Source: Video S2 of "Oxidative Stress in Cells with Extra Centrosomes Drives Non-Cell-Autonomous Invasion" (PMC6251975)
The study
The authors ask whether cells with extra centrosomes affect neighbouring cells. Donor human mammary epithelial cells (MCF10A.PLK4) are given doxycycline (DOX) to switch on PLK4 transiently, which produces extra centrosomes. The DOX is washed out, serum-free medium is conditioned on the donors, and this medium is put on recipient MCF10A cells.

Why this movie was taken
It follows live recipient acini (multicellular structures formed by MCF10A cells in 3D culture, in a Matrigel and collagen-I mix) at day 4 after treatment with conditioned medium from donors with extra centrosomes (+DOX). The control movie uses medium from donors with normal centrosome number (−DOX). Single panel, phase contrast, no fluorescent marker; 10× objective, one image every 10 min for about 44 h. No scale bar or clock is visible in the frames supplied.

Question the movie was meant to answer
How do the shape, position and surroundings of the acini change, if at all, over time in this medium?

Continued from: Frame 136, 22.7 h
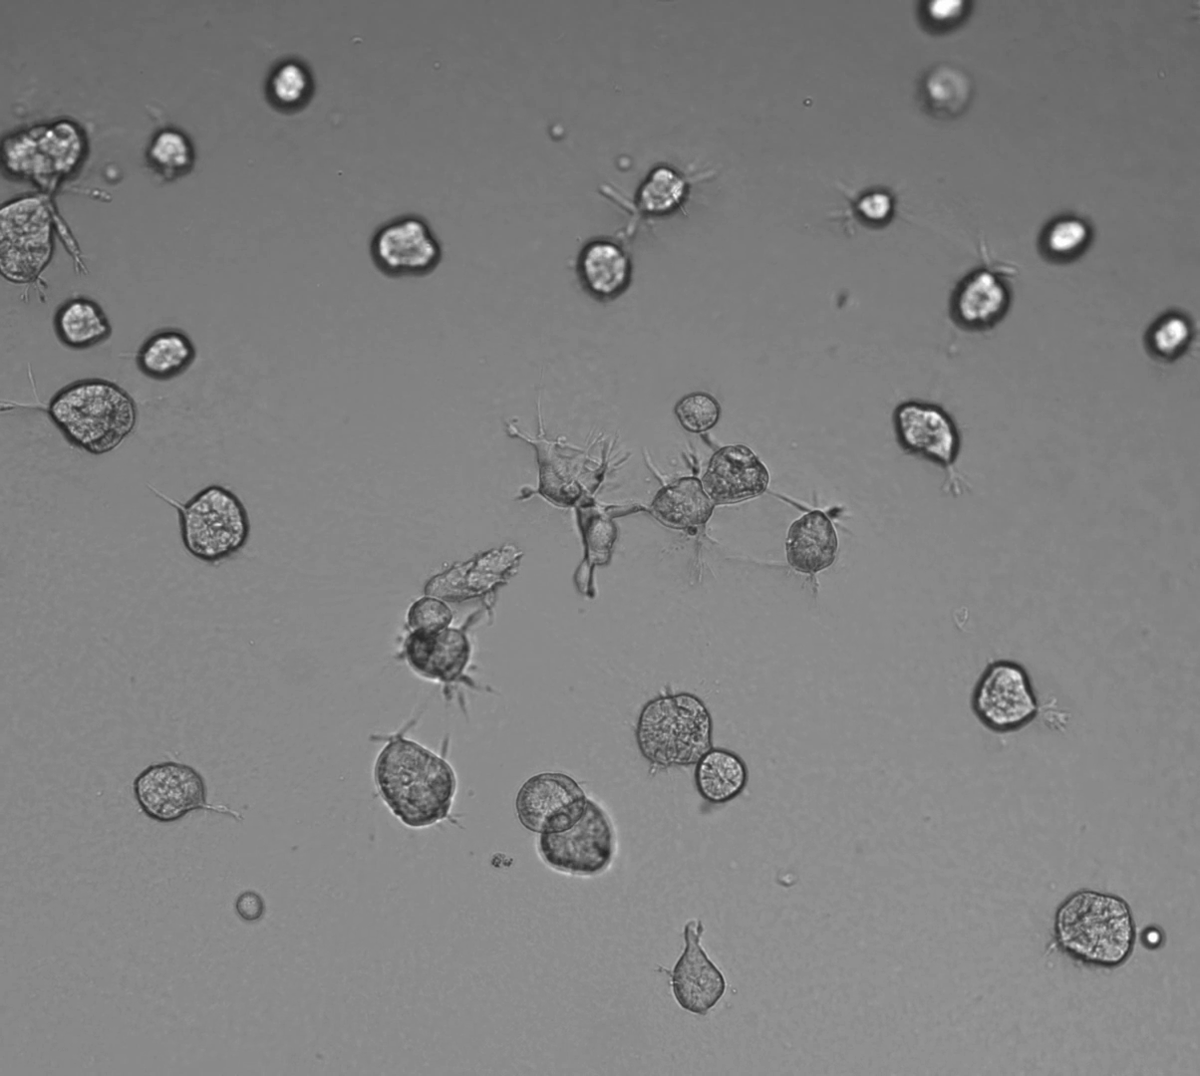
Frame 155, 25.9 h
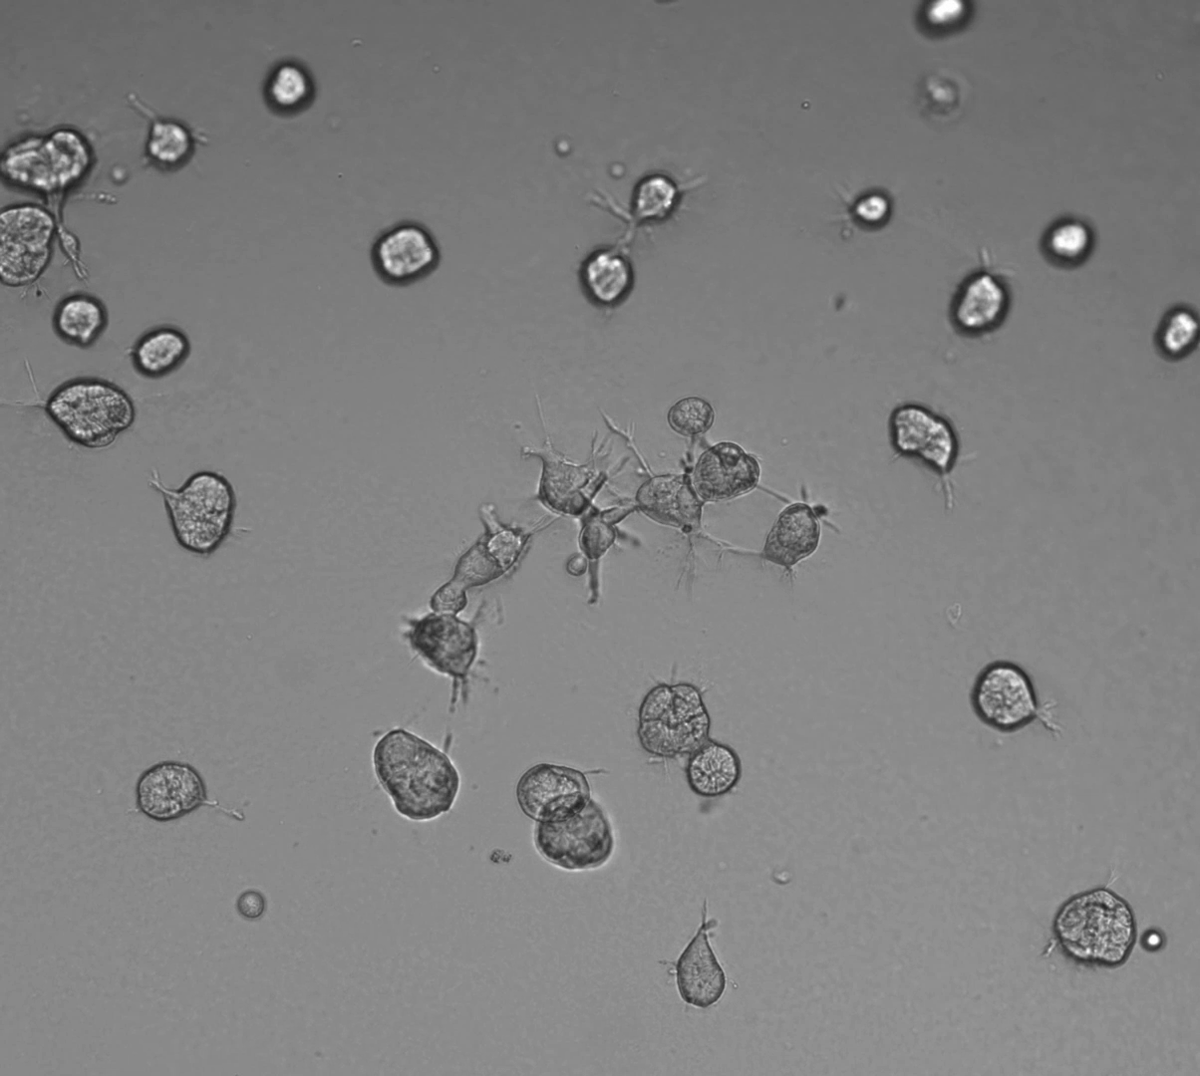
The invading cluster now joins the central network, and its whole chain comes under strain. Its tongue sends fine processes forward by 23.2 h and reaches the spiky acinus and spindle by about 24 h. The front then bunches into a knobby mass while a thin link persists. Behind it, the round member is drawn into a narrow neck and the dark member becomes angular, so junctions probably transmit actomyosin pull from the front. Reaching the target fits guidance by aligned collagen or local cues, but does not prove attraction.

The network also keeps probing outward: a pair member grows a branched process past the spiky acinus into open gel, on the side facing the upper pair. The acinus on the pair's other side tapers into the lower of its two existing strands, whose base thickens as if loaded.

By about 25 h, a process of the large bridged pair carries a spindle-shaped swelling, possibly a cell body moving out along it. A similar swelling had formed near 17.6 h and flattened again, so such advances are not always completed. A small round body beside the spindle could be a cell or a bleb.

Elsewhere, a scalloped acinus smooths again, so compaction continues alongside invasion.

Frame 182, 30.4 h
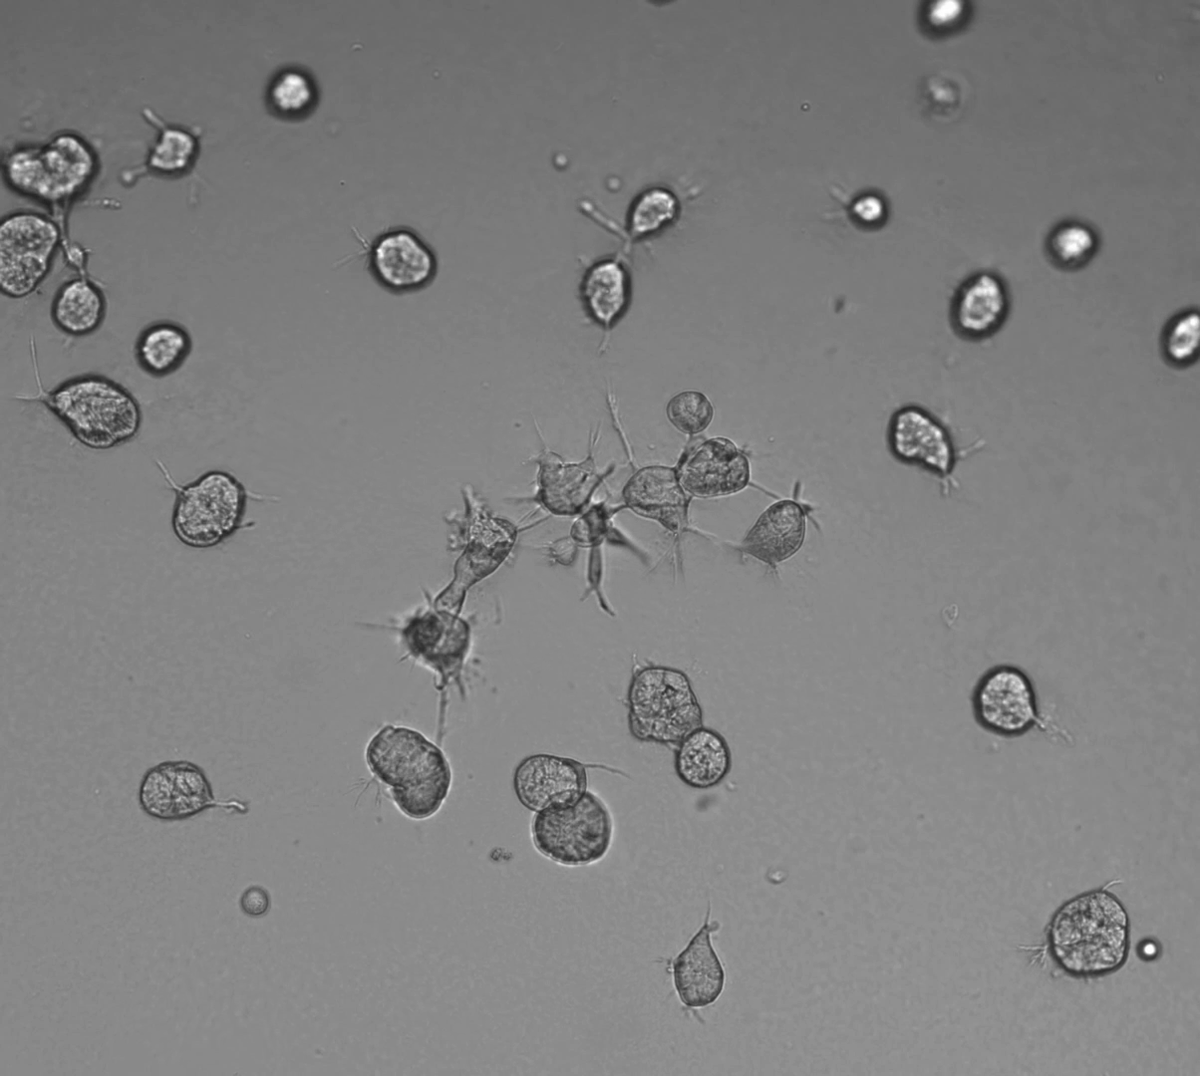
The network now consolidates more than it expands, with cells redistributing along links that stay under tension. The invading cluster's round member stretches into a stalk, while the front spreads into a ragged crown of cells and keeps its thin links to the spiky acinus and spindle. The dark member braces with new spikes facing away from the front and regains contact with the large acinus below by about 27.6 h. That acinus folds into a bean shape from about 28 h; pull through the link or internal rearrangement could explain this.

The spindle's body condenses into a dark knot as its processes lengthen and fork. The small round body beside it becomes irregular with fine extensions, favouring a live cell over a bleb.

The large bridged pair's swollen process meets the compact acinus below by about 29 h, as that acinus shifts toward it. Another compact acinus sprouts spikes from about 28 h. One acinus near the far edge withdraws its process by about 28 h and smooths, and the fine link it had shared with a neighbour since about 17 h fades almost from view. Recruitment therefore continues, but not every link is kept.

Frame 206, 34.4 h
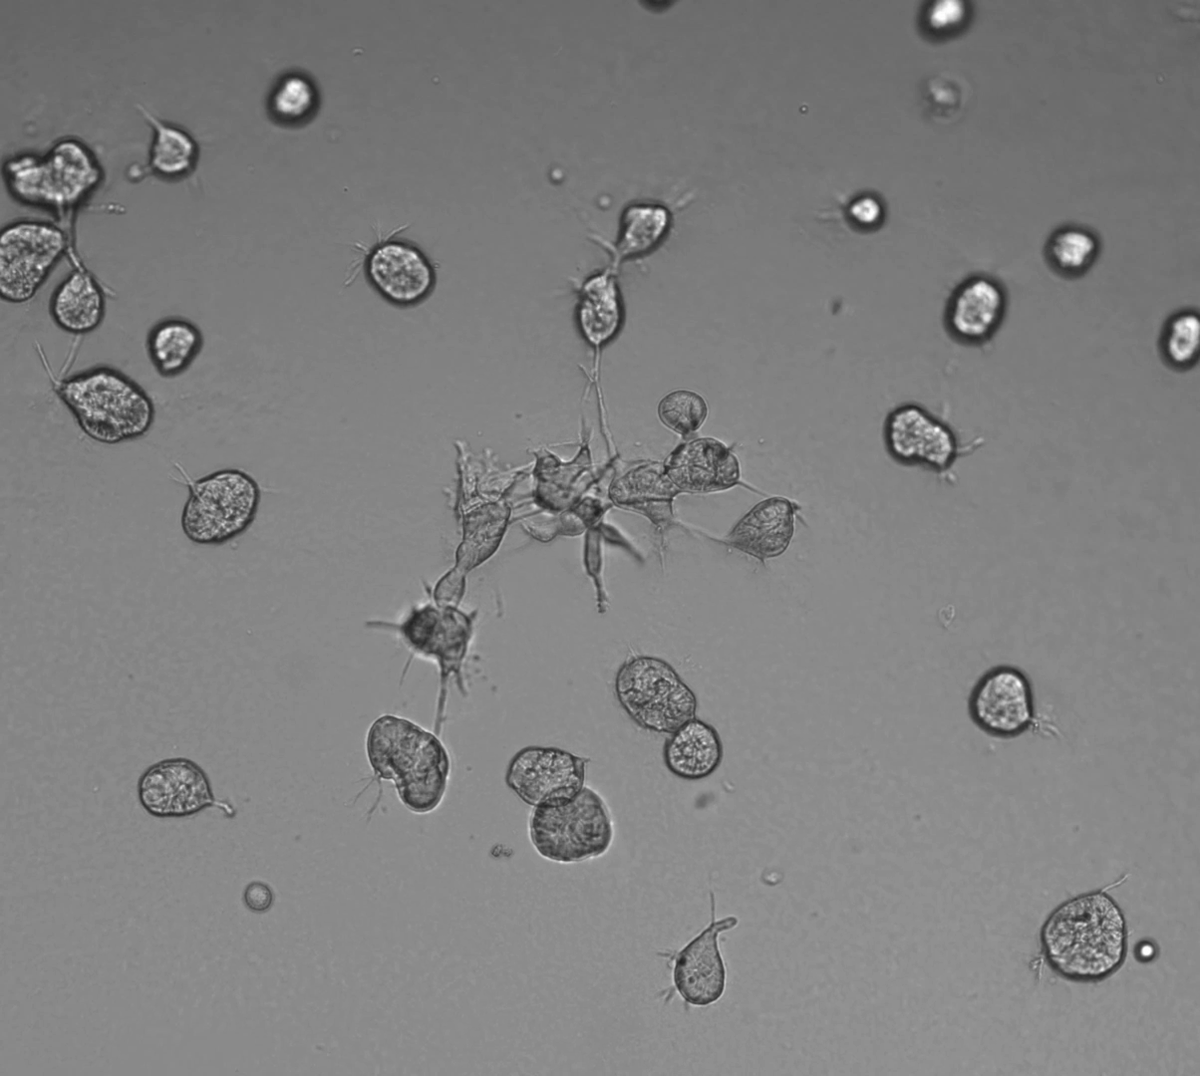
The central network now recruits the upper pair of acini and probably contracts the gel around it. A process from the upper pair's lower member meets one rising from the network by about 31.7 h; the spiky acinus adds a second strand by about 33.8 h. Both upper acini then sit closer to the network, and small free bodies beside them shift the same way, while the large acinus and the unlinked touching pair below move up toward it. Because bodies above and below move in opposite directions, and those farthest away hardly move, sample drift cannot explain this; traction transmitted through matrix as well as cell links can.

The crown spreads from about 32.4 h into a webbed sheet bridging to the spiky acinus, so the invading cluster is merging through a broader cellular contact. Behind it, the neck swells into a bead, perhaps a cell in transit.

Near the large bridged pair, the compact acinus tapers, and a new strand joins it to the acinus below. Meanwhile, a touching-pair member retracts its long process by 31.7 h and the scalloped member of the other touching pair becomes a smooth oval, so reversal persists outside the network.

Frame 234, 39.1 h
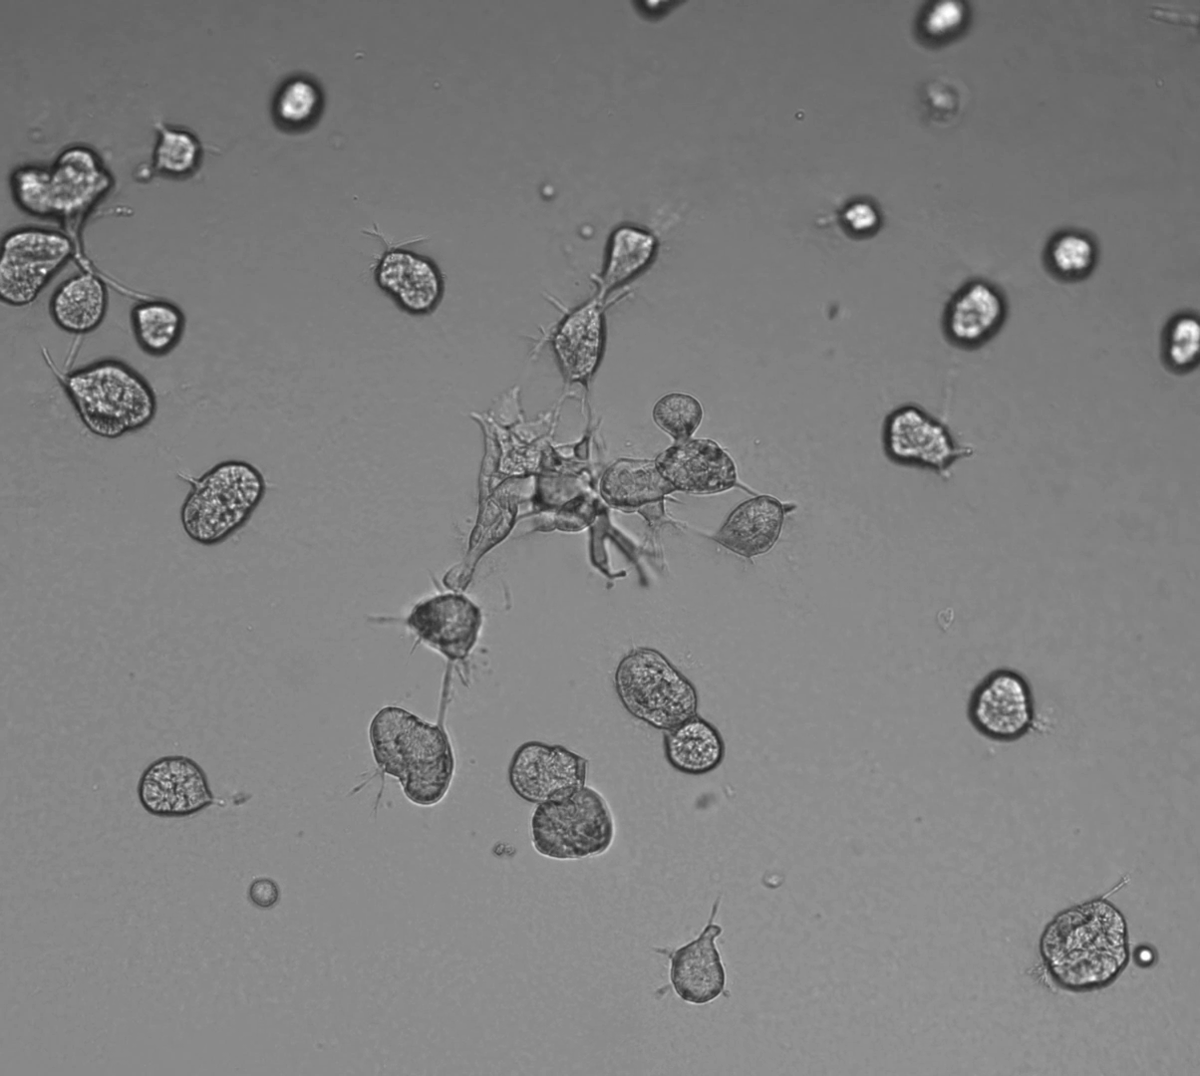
The central network now tightens by pulling its members in, and traction probably passes through the gel as well as through cell links. The upper pair moves down toward the network as its link shortens. Small free bodies beside it shift the same way, more for the nearer one, while distant acini barely move. That graded displacement favours local matrix contraction over sample drift.

The crown's sheet first draws into a pointed horn by about 36.8 h, then spreads upward and meets the upper pair's strand by 39.1 h, adding a second route. Behind it, the neck's bead shrinks to a small knob by 36.8 h and the stalk thins, so its contents probably moved into a neighbouring body. The dark member then becomes more compact, though still joined below.

Near the large bridged pair, a process closes on another compact acinus from about 36 h and touches it by about 37.8 h; that acinus draws out a point at the contact and moves toward it. Elsewhere, the lowest acinus shortens its neck and another loses most of its process, so invasion stays reversible outside the networks.

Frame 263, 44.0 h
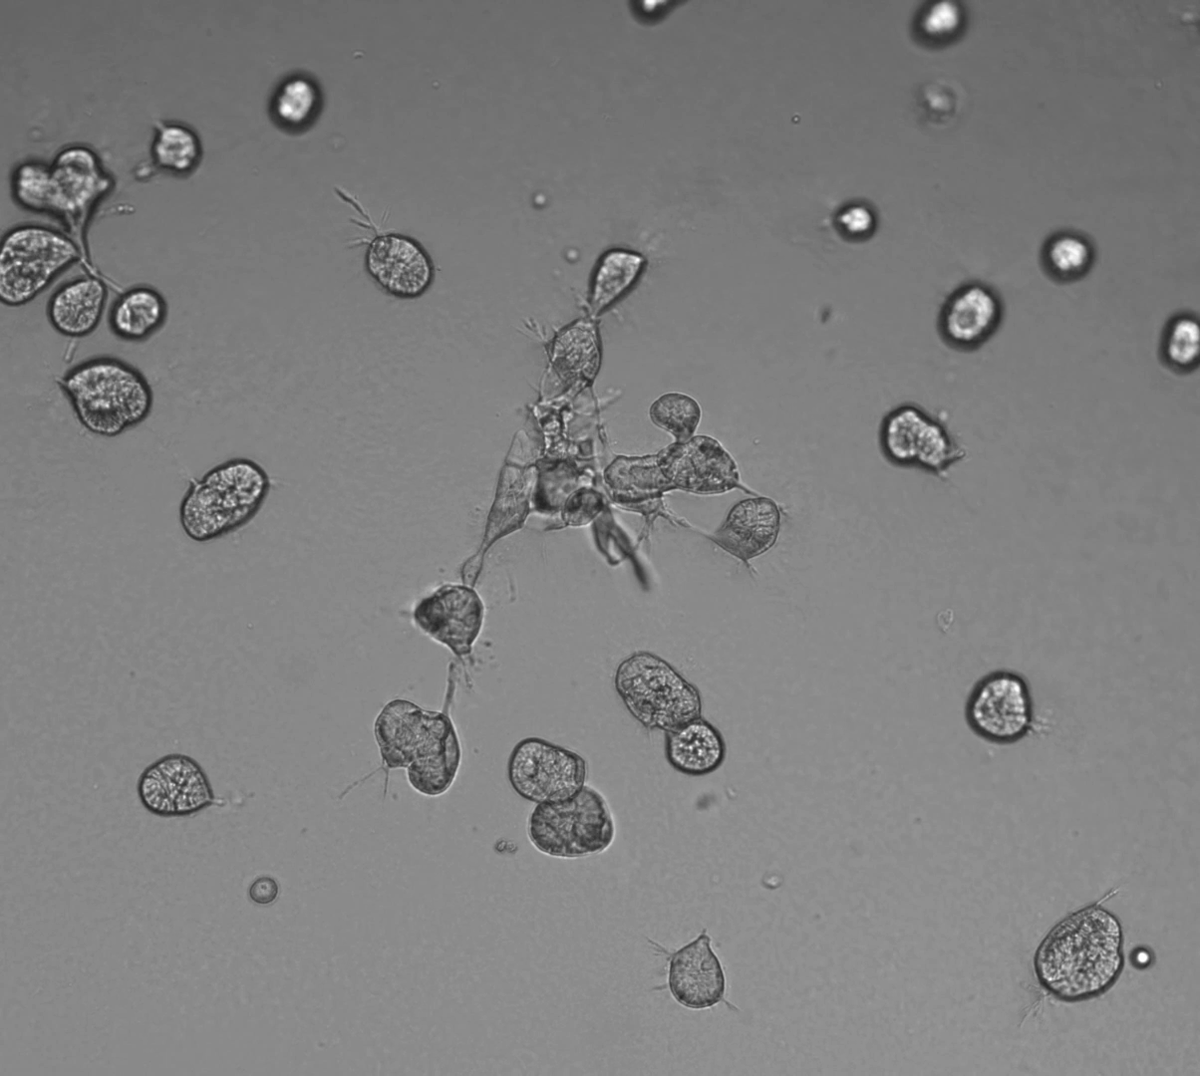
The central network is still contracting, and its invading front becomes part of a load-bearing hub. The crown's horned sheet is drawn inward by about 40.8 h and merges with the upper pair's strands. The upper pair moves closer to the hub, and the nearest free body follows. Behind the front, the stalk fills into a smooth spindle and its knob flattens into a taper, as expected if actomyosin tension pulls the dark member forward. That member loses its rear-facing spike at the end, while its link to the folded acinus below thins and may be parting. The folded acinus deepens its clefts.

Near the large bridged pair, the recruited acinus is reeled in almost to contact. Meanwhile, an unconnected acinus extends a long process from about 41.6 h and shifts toward it, whereas the lowest acinus loses its neck and the large scalloped one smooths.

By the end, some acini have become a collectively invading network, but others remain compact. Whether the medium drives this depends on the −DOX control.

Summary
MCF10A acini are epithelial balls held together by cell-cell junctions and attached to the gel by integrins. They invade by extending processes, gripping matrix and pulling, probably through actomyosin; in other work, MCF10A acini first anchor non-proteolytic actin spikes in the basement membrane, then load it by myosin II contraction [PMC8394122]. At 0 h most were compact, though several already had protrusions. By 11.4 h some had branched or stretched into spindles, while others had retracted. Neighbours near the centre met at about 12.4 h, and further links formed through 17–19 h. From about 20.7 h, cells of the touching cluster advanced as an attached tongue, reaching the central acini by about 24 h. Strain along this chain stretched one member into a stalk by 30.4 h. The upper pair joined at about 31.7 h, and by 44 h the network had drawn together into a hub. A smaller network formed around the large bridged pair. Cells mostly moved as connected groups, so junctions probably held. Other acini stayed compact or smoothed again.

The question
The movie answers the descriptive question largely, but the causal one not by itself. Acinar shape changes clearly: smooth bodies sprout processes, stretch, fold and fuse into multicellular strands (compare 0, 11.4 and 30.4 h). Position changes too: the tracked acini ended a median of about 0.7 acinus diameter from where they began, and linked ones were drawn together between 22.7 and 44 h. The surroundings are answered partly: gaps fill with cellular bridges and free bodies shift toward the hub, implying matrix contraction, but collagen is not visible. The companion movie of the same length, most likely the −DOX control, looks very different: nearly all acini stay smooth, no network forms, and acini end only about 0.1 diameter from where they began. That comparison fits an effect of medium from donors with extra centrosomes. However, each condition is one field, some acini here had protrusions before filming, and acinar spacing and starting state differ, so attribution still needs quantification across replicates. The movie does not show which secreted factor acts.

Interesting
1. Gel contraction at a distance. Free bodies and unlinked acini above and below the hub move in opposite directions, both inward, which excludes sample drift. The unlinked pair below the hub travels more than one acinus diameter. Traction may therefore pass through collagen and help acini find each other. Some inward shift by 11.4 h precedes the links, so contact is not needed to start it, though uneven gel settling could contribute; nothing comparable happens in the likely control. Confidence is moderate to high for contraction, lower for guidance. Embedded beads and collagen reflection imaging, with and without myosin inhibition, would test this.

2. Links may stabilise invasion. Free processes often retract and their acini smooth, while many central links persist. Exceptions exist: the cluster's lower link broke, re-formed and may be parting at the end, and a fine link between two outer acini faded by about 28 h. Tension or contact could maintain the invasive state. Confidence is low to moderate, since stronger invaders may simply link more. Compare lifetimes of linked and free processes, then cut links by laser.

3. Uneven responses in shared medium. Compact acini persist beside invaders, and several lie at apparently different depths. Local matrix, depth or inherited cell state could set the threshold. Confidence is high for the variation, low for its cause. Use 3D imaging with collagen, laminin and signalling reporters.

